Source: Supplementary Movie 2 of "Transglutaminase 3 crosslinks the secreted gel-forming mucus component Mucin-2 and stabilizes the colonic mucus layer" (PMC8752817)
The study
The authors ask whether transglutaminases, enzymes that can crosslink proteins, act in the secreted mucus of the mouse colon, and whether this affects the mucus and its barrier function. They compare wild-type mice with mice lacking individual transglutaminases.

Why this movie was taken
It is the wild-type half of an ex vivo mucus integrity assay; a companion movie shows Tgm3-/- tissue. A living colon explant, muscle layer removed, is mounted in a perfusion chamber at 37 °C. Fluorescent 1 µm beads (red) were placed on top of the mucus to mark its surface, and the tissue is stained with Syto 9 (green). The mucus itself is not stained. Pronase, a protease mixture, is added to the solution on the apical (mucus) side; its exact timing relative to the first frame is not stated. Single panel: confocal z-stacks rendered as 3D surfaces, seen from the side. Stacks were taken every 5 min; the printed clock, apparently min:s, runs from 0:00 to 65:02. Scale bar 50 µm.

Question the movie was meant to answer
Where are the beads relative to the tissue surface over about an hour with pronase, and does this change?

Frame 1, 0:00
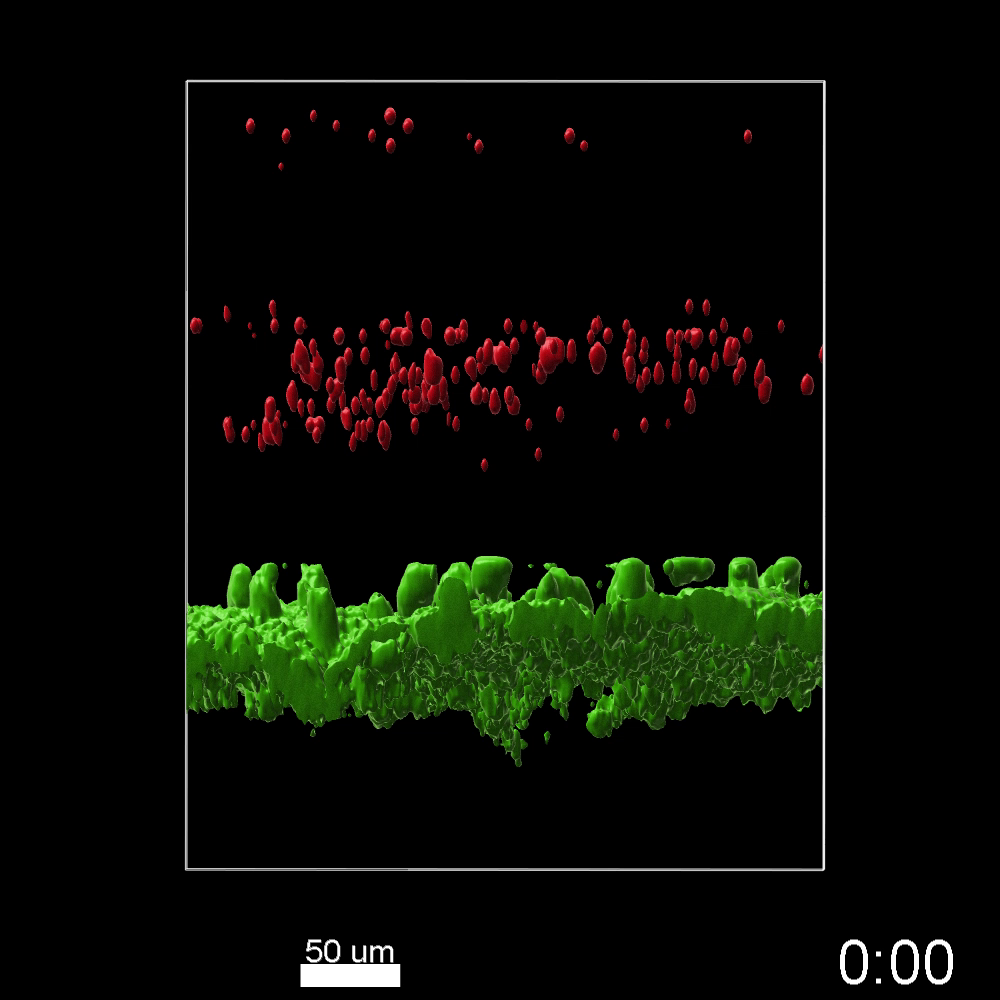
The colon explant is keeping the luminal beads well away from its epithelium, and the unstained mucus is what fills the gap. Goblet cells in the surface epithelium and crypts secrete this gel, built mainly from the mucin Muc2, whose polymers form a net held by disulfide bonds and possibly by transglutaminase-made isopeptide crosslinks. In healthy mouse colon, the inner layer is attached to the epithelium and dense enough to exclude bacteria-sized particles, so 1 µm beads rest on it or enter only its outermost part; one untreated wild-type series gave about 115 µm of bead-free mucus (PMC4498832).

Here most beads form a band roughly 70–150 µm above the general tissue surface, with a clear zone beneath, so the barrier is still excluding them. The band's depth probably combines an uneven mucus surface, some bead penetration and the oblique view. A few beads lie about 100 µm higher, perhaps on loose mucus or in the fluid. Syto 9, a nucleic acid dye, outlines the mucosa; the rounded projections may be shedding cells or epithelial folds. Many end at one flat level only 20–25 µm above the surface, so the rendering probably cuts them off and hides their true height.

Pronase will test the gel: if it cuts accessible mucin protein backbone faster than secretion replaces it, the network should loosen and the beads should descend. Crosslinks that resist proteases would slow this.

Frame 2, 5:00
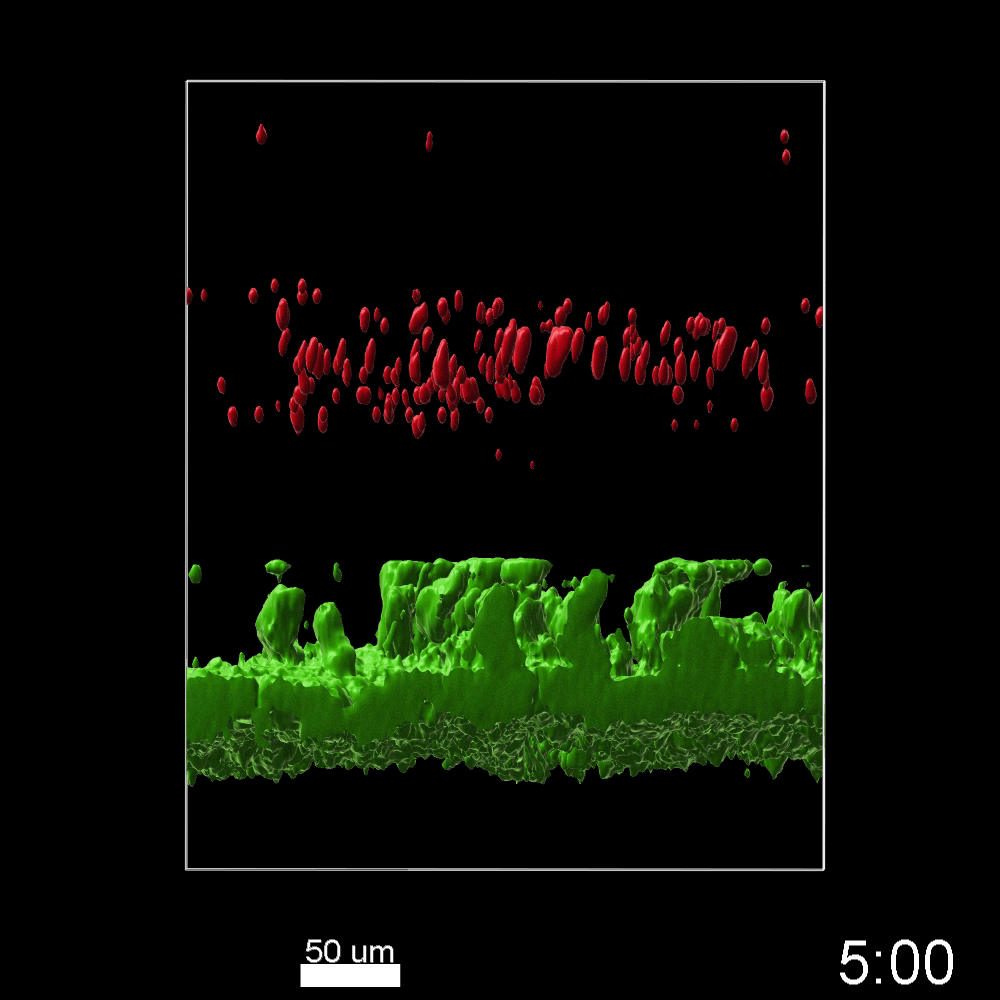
The mucus still holds the beads off the epithelium, and the gap has widened instead of collapsing. The bead band now sits roughly 115–195 µm above the general mucosal surface. The band's level rose only slightly, while the whole stained layer sank about 30 µm. Individual beads are hard to match with those at 0:00, so the band keeps its level but a fixed arrangement, and with it a coherent gel, cannot be shown for this interval. The sparse beads far above were rearranged and fewer, as expected if loose.

Healthy mouse colon mucus is reported to grow only about 2 µm per minute (PMC11045866), so secretion alone probably cannot explain the added gap. The tissue may have relaxed or shifted on its mount, with the gel expanding as protease cuts loosen it. Thickness therefore does not show that the net is intact.

The Syto 9-stained projections now stand about 50 µm above the mucosa, but their flat upper limit has not moved while the tissue sank by about the same amount as they seem to have grown. They were therefore probably already there and are only now shown to a greater height. Shedding cells held in mucus remain a likely identity, and a few pieces are detached.

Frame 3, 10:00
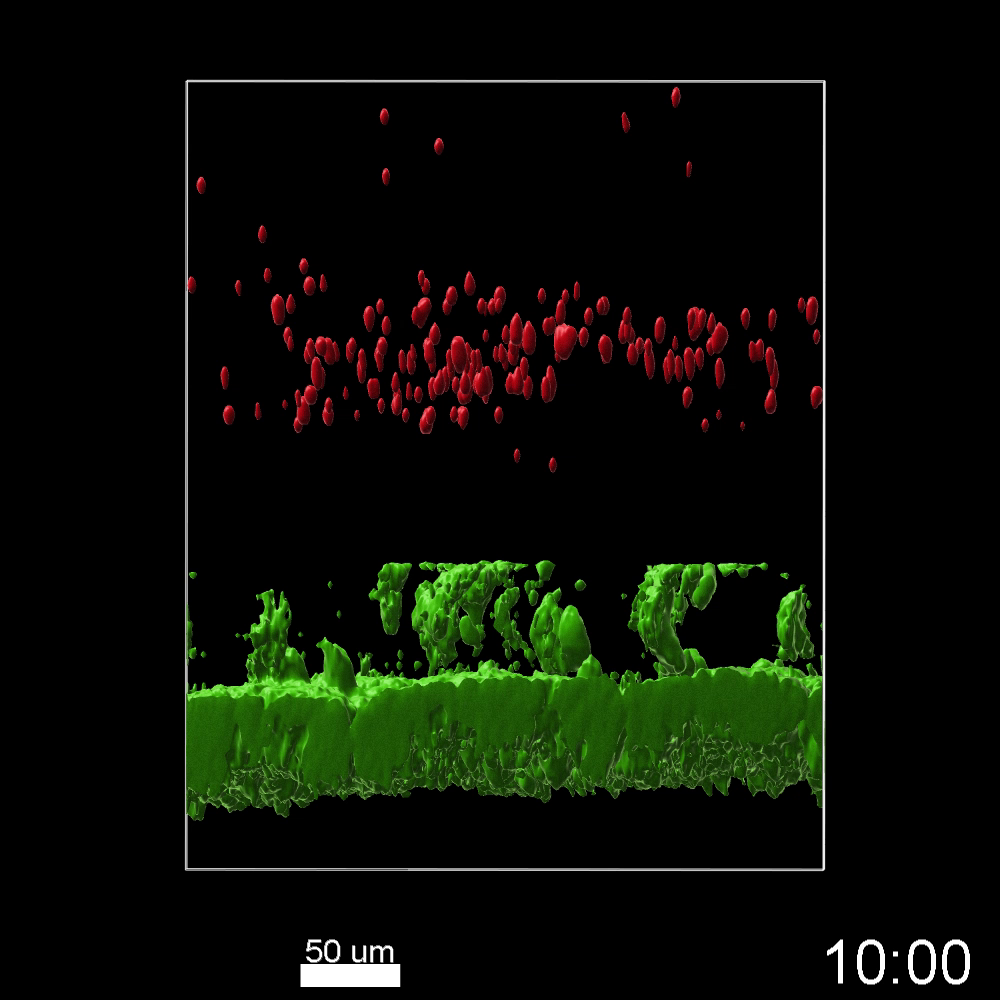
The mucus is still carrying the beads, and the widening of the gap has slowed. The mucosa settles about another 10 µm while the beads rise by no more than a few micrometres, so the main band lies about 125–200 µm above the surface, and even the two lowest beads stay at the same height. A fraction of the beads can be followed, shifting sideways by up to about 10 µm, as if the gel is sliding or shearing gently but remains at least partly connected. Any pronase cutting has not yet opened the net enough for 1 µm beads to sink. The scattered beads above have rearranged again, which fits fluid or loose mucus.

The Syto 9-stained projections have changed more: broad columns are now perforated, thinned and partly detached, with small fragments around them. They are probably shed epithelial cells breaking up, with the pieces perhaps held in mucus, although lost staining near the surface threshold could look similar. Pronase, explant stress or both could be responsible. Their flat upper limit is still unchanged although the tissue has sunk, as expected for a rendering cutoff.

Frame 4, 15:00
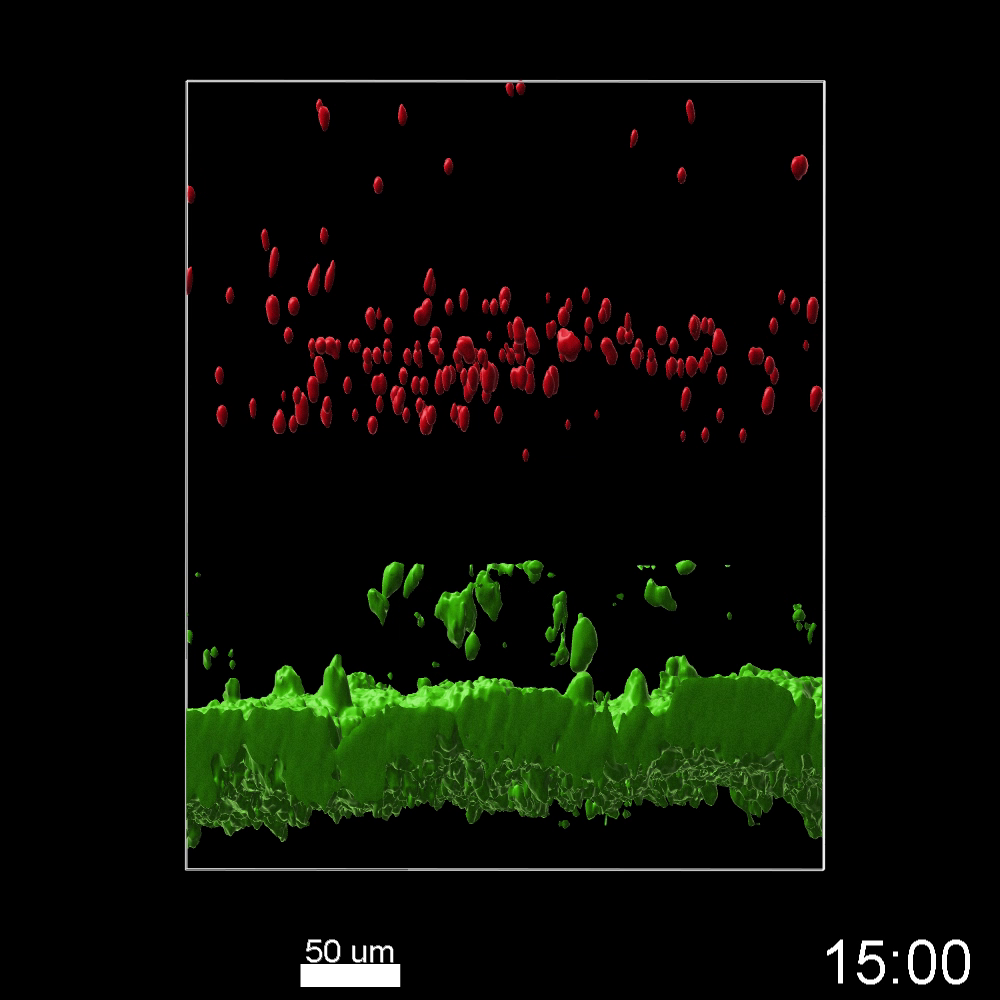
The mucus is still holding the beads away from the epithelium, with no sign of inward penetration. The main band stays about 125–205 µm above the mucosal surface, recognisable clumps largely keep their positions, and one of the lowest beads shifts a few micrometres sideways without sinking. The stained tissue settles roughly another 5–10 µm, so the slight extra clearance is probably tissue movement more than mucus growth. Any cutting by pronase has not yet made the gel passable to 1 µm particles.

The shed-looking material is clearing faster. The perforated columns have mostly gone, leaving separate rounded bodies about 10–30 µm long in the gap, probably single cells or small clusters whose remnants have dispersed, degraded or lost stain. Several stay suspended near their earlier positions, as expected if mucus holds them. Beneath, the epithelial sheet remains continuous, but small cones project from it, some beside clefts; these may be cells being extruded, although detachment itself is not resolved.

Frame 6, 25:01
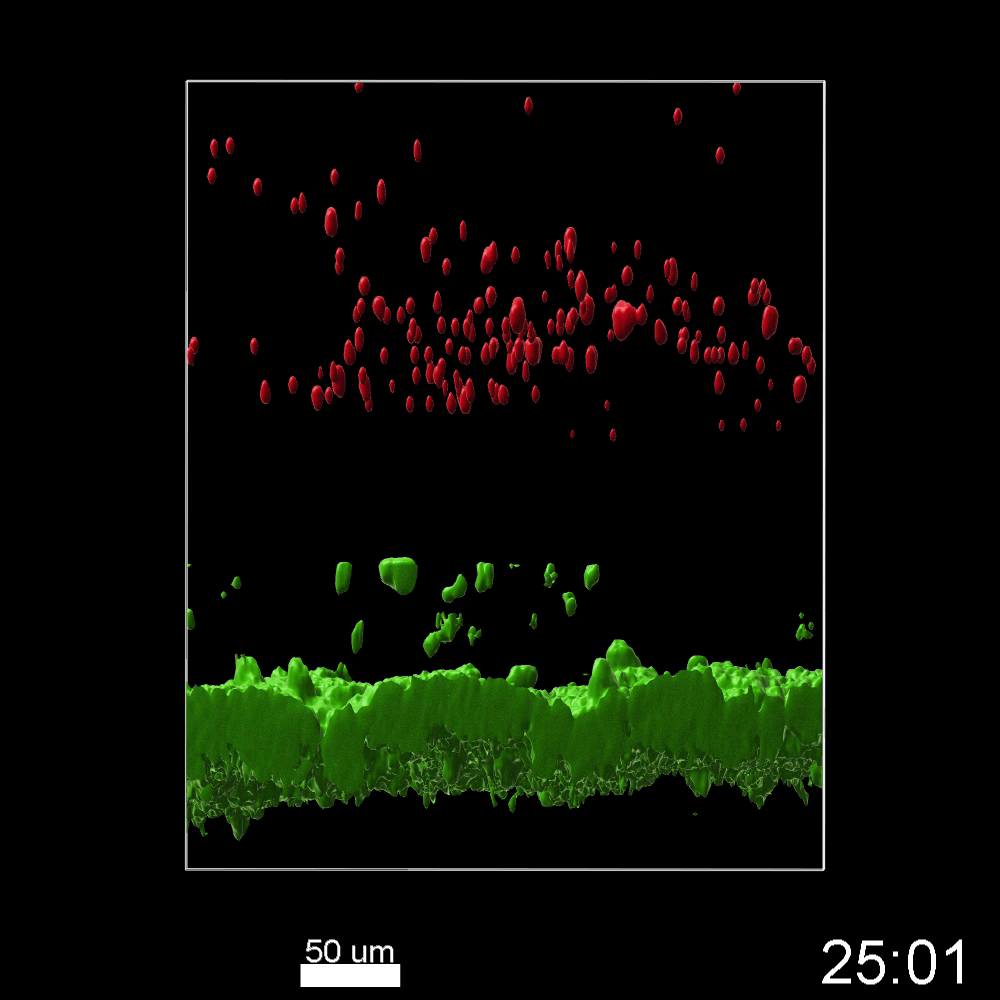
The mucus is still excluding the beads, but its outer part is spreading upward unevenly. The band's lower edge and the lowest beads rise about 10 µm, partly matched by a roughly 5 µm rise of the tissue, so the clear zone hardly changes. Higher bead clumps rise about 12–20 µm, and some outlying beads appear to rise nearly 40 µm, so the band deepens. It also slides 20–30 µm sideways while the epithelium shifts about 10 µm the opposite way, with the upper clumps moving furthest. That pattern fits shear and swelling of a still connected gel. Pronase may have cut some of its links, but untreated mouse mucus grows about 2 µm per minute (PMC11045866), enough to lift the main band this far without any loosening, and perfusion flow or tissue movement could contribute.

The shed-looking bodies are now being displaced too, so mucus near the tissue probably holds them less firmly than before. The large body above one epithelial cone is gone by 25:01, and a low, rounded mound lies near where the cone stood, consistent with a shed cell being carried off. The epithelium below remains continuous.

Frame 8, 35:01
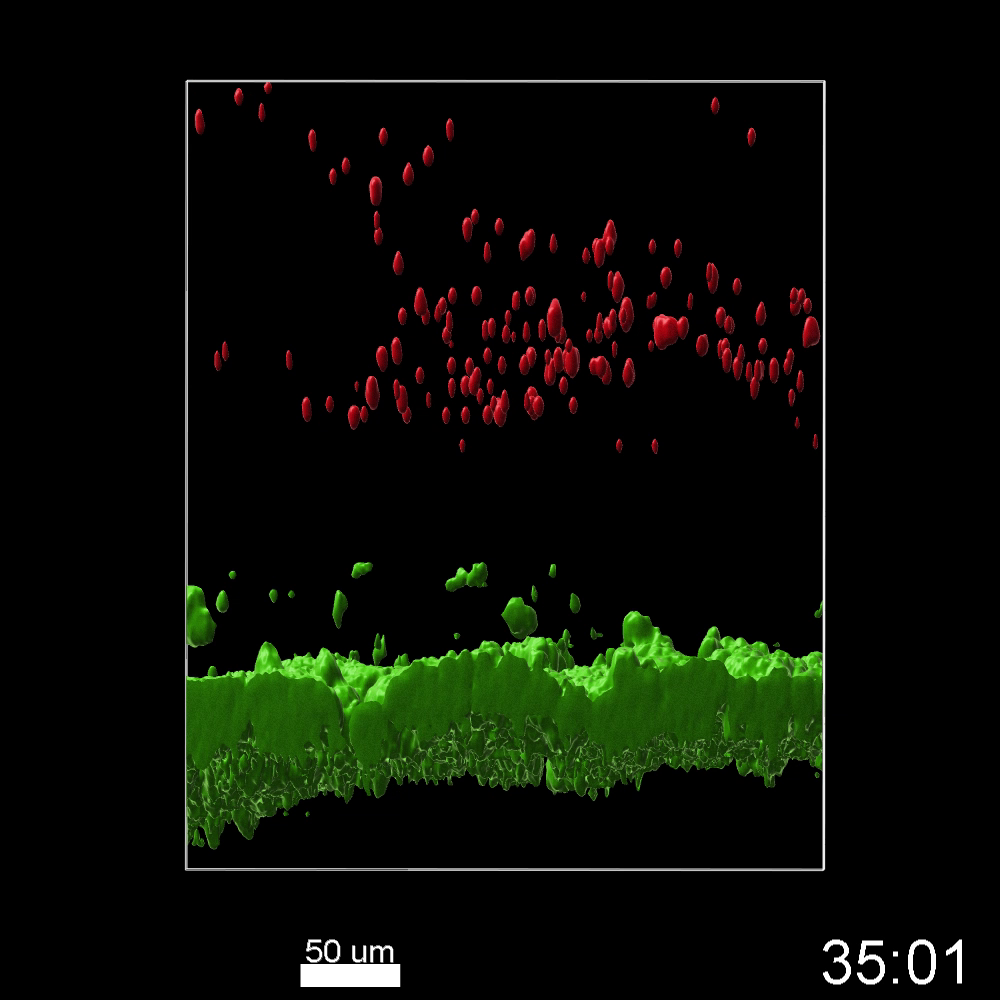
The mucus still keeps the beads out, but the gel is deforming unevenly. The string of outlying beads above the band rises by about 5–17 µm and the band's upper part stays nearly level, while the lower clumps and lowest beads descend about 5 µm. Bead clumps keep their arrangement as they slide about 20 µm, so the beads are probably carried within a stretching, connected gel instead of sinking through it. The clear zone shrinks by about 10 µm to roughly 110–115 µm, partly because the tissue has tilted and risen beneath the band. One new bead at the lowest level could have drifted into the volume.

The epithelium now appears to shed: the low mound noted at 25:01 swells, then a body about 20 µm across hangs just above that site, probably an extruded cell or small cluster. Nearby, a large suspended body apparently travels opposite to the beads while a pair of bodies barely moves, suggesting uneven anchorage or flow in the near-tissue mucus. The epithelial sheet stays continuous.

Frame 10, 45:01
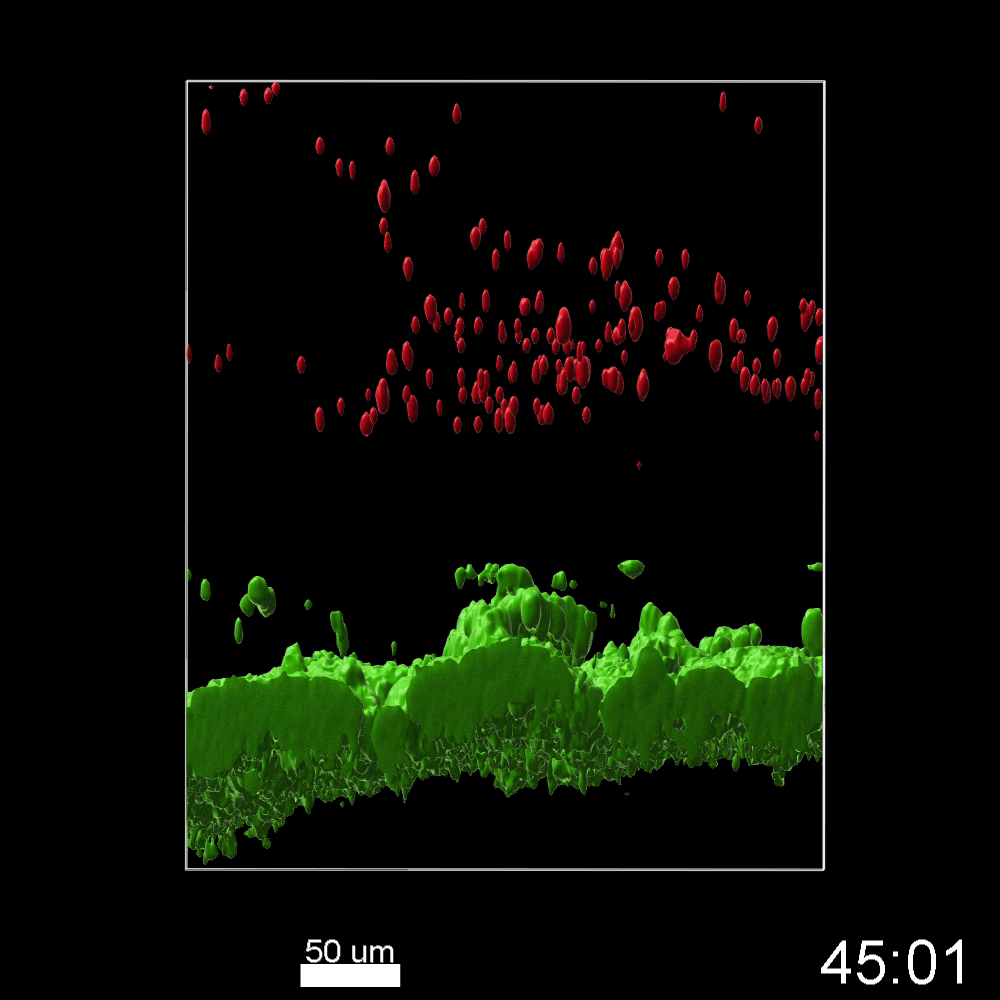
The epithelium is now disrupted more deeply, while the mucus still keeps the bead band out. A patch about 75 µm wide bulges roughly 30 µm above its surroundings, mostly in the first five minutes, then broadens. The underside of the stained layer barely moves, so this is a local epithelial event and not a whole-tissue shift. Elongated bodies stand side by side with gaps along one flank, probably columnar cells losing contact and being shed as a group. Pronase reaching adhesion proteins could explain this, as could explant stress or contraction. The body seen hanging here at 35:01 rides up with the patch and joins it as a cap, so it may never have been free. That cap now reaches the flat rendering limit, so the patch's full height is unknown.

Most bead clumps descend together by about 3–8 µm with their arrangement kept, suggesting slight settling of a connected gel. One of the lowest beads sinks about 10 µm, possibly early local penetration. About 110 µm of clearance remains over most of the mucosa, but at most 65–80 µm over the bulge.

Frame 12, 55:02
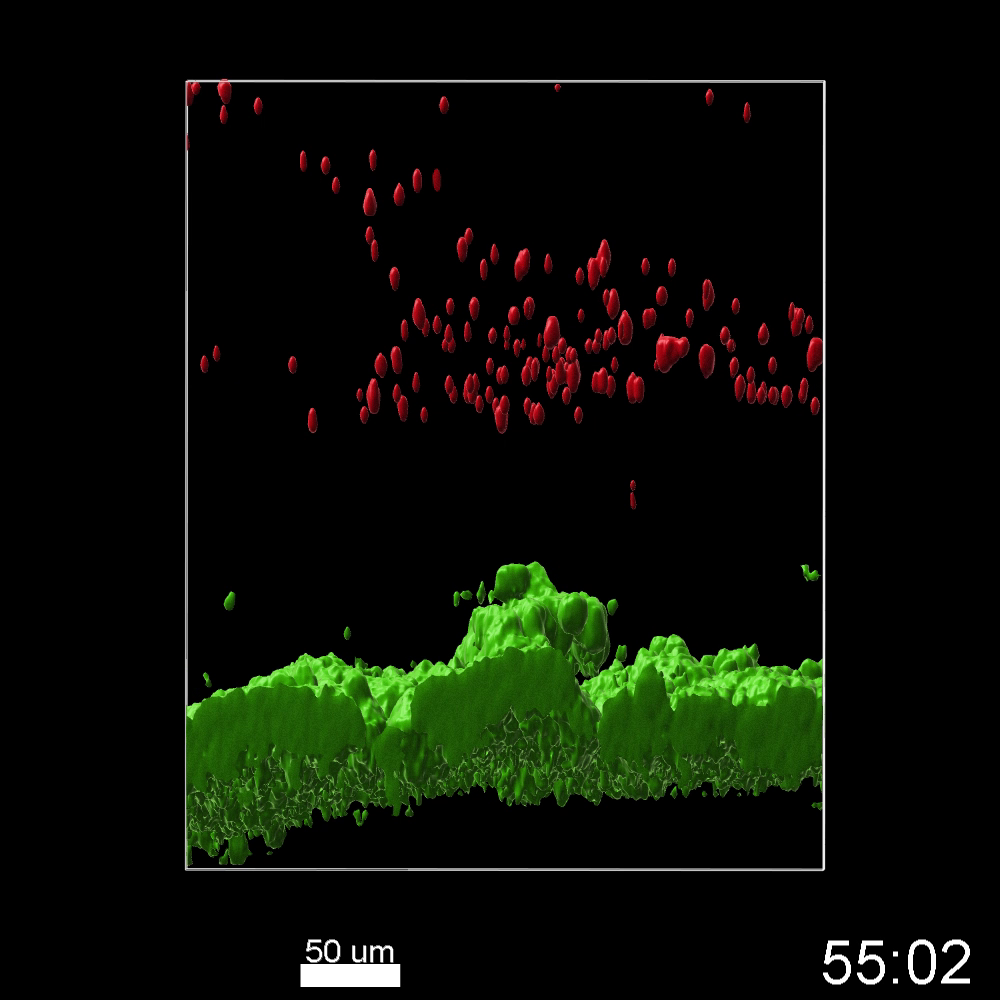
The mucus still excludes the main bead band, while the epithelium beneath it continues to come apart. The bulging patch's shoulder keeps its height as the tissue around it sinks roughly 5–10 µm; its top stays at the rendering limit, so any further rise there would be hidden. Rounded, column-like cells now overhang the patch's cleft flank, and the stained layer beneath it looks more hollow, consistent with epithelium peeling away, probably through weakened adhesion.

Most free bodies near the tissue have disappeared, been displaced or risen out of the rendered zone, so little there now seems to anchor them. The bead clumps, however, drift only about 5 µm sideways with their arrangement kept, so the outer gel remains connected. Upper beads descend about 5–8 µm and the lowest clumps barely move, a slight compaction that partly reverses the earlier swelling.

The isolated low bead descends another 10 µm or so, joined by a second, slightly lower one that appears partway through. Local penetration is possible, but the tissue beneath sank similarly, so attached mucus could have carried them. Clearance is about 115–125 µm over most mucosa and at most 65–70 µm over the bulge.

